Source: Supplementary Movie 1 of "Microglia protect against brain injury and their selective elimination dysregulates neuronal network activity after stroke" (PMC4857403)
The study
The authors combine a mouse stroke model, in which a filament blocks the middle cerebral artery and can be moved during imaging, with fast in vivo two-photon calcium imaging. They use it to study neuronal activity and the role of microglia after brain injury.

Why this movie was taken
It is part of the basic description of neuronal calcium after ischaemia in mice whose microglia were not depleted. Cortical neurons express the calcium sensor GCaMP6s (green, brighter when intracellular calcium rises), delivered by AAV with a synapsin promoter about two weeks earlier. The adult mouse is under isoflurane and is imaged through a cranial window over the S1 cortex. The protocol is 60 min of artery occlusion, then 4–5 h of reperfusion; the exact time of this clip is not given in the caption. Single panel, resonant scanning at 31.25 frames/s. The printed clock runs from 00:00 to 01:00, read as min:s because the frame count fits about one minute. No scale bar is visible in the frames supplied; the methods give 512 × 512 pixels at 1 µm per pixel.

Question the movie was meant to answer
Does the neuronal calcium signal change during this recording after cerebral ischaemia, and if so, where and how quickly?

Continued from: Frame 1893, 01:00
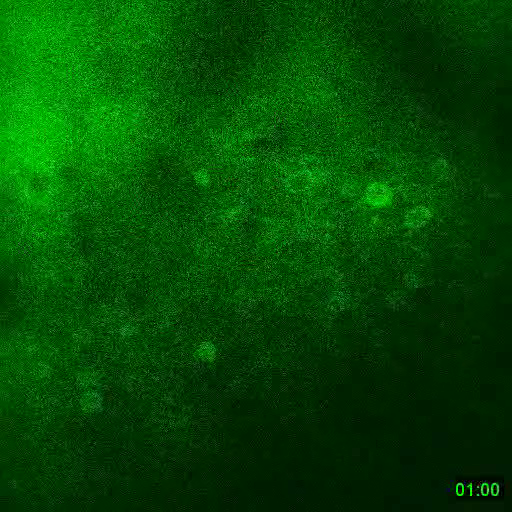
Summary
Cortical neurons keep cytosolic calcium low with ATP-driven pumps and exchangers, and ischaemia starves those pumps. The patch began at low calcium (00:00–00:04). From about 00:04–00:05, neuropil at one corner and along that edge loaded abruptly, and an oblique front then recruited neighbouring tissue, passing mid-field by 00:07 and reaching the far corner just before 00:10. The likely mechanism is a spreading depolarisation: potassium and glutamate released by depolarised cells trigger the next strip, opening NMDA and voltage-gated calcium channels. A few somata lit up ahead of the front. After a small early fall, calcium stayed nearly level for most of the patch until about 00:45, so entry probably matched removal. The corner recruited first began a slow decline at about 00:27–00:29. From about 00:46 most neuropil fell together, which suggests net clearance, while several somata fell more slowly. At 01:00 about half of the plateau gain remained. No second wave crossed. Membrane voltage, blood flow and microglia were not visible, so the mechanism and their roles are inferred or untested here.

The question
Yes. Neuronal calcium changes strongly, first at one corner and then across essentially the whole patch, though weakly in one corner where sensor is probably sparse. The front crosses the field in about 5 s, at 8–9 mm/min on entry and about 7 mm/min later, if the stated scale and real-time clock apply. This is toward the upper end of the 2–9 mm/min reported for spreading depolarisation in human cortex (PMC5602748). The movie answers whether, where and how quickly clearly: 00:00 shows baseline, 00:06 and 00:08 the moving front, 00:36 the sustained load and 01:00 partial decline. It answers the cause only partly. The same study's wave evoked by potassium chloride shows the same sequence of front, plateau and late-clearing somata, with a half-duration of about 43 s against about 50 s here, and it returns to baseline. That supports spreading depolarisation, but means the time course alone does not mark ischaemia. The study's clip of ischaemic cortex without microglia shows local fluctuations and no such wave. One clip without a voltage record still cannot prove that ischaemia triggered this wave. Full recovery is not shown.

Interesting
Several single somata lit up a few tenths of a second to about a second before the front reached them. Two of them lie where bright somata stood out later, the brightest one and one in the dimmer half. They may be excitable cells responding to early potassium, glutamate or synaptic drive, or simply well-focused cells with much sensor. The sequence is fairly certain, the cause is not. Imaging a glutamate sensor with GCaMP, with and without synaptic blockers, would test it.

Clearance did not retrace the wave. The corner recruited first declined first and kept only about a quarter of its gain, a bright edge zone recruited one to two seconds later kept most of its gain, and the rest fell almost together. The order is well supported; local perfusion or pumping, blood overlying the tissue, or dense sensor could each explain it. Ratiometric calcium imaging with vessel labelling and flow measurement would help.

At 01:00 some somata are rings around dimmer centres, while a few smaller ones look filled and did so from the time they became visible. Filled cells could have sensor in the nucleus, a sign of injury or overexpression, or simply be sectioned off-centre; confidence is low. Z-stacks with a nuclear marker before and after, then later imaging for survival, could decide.

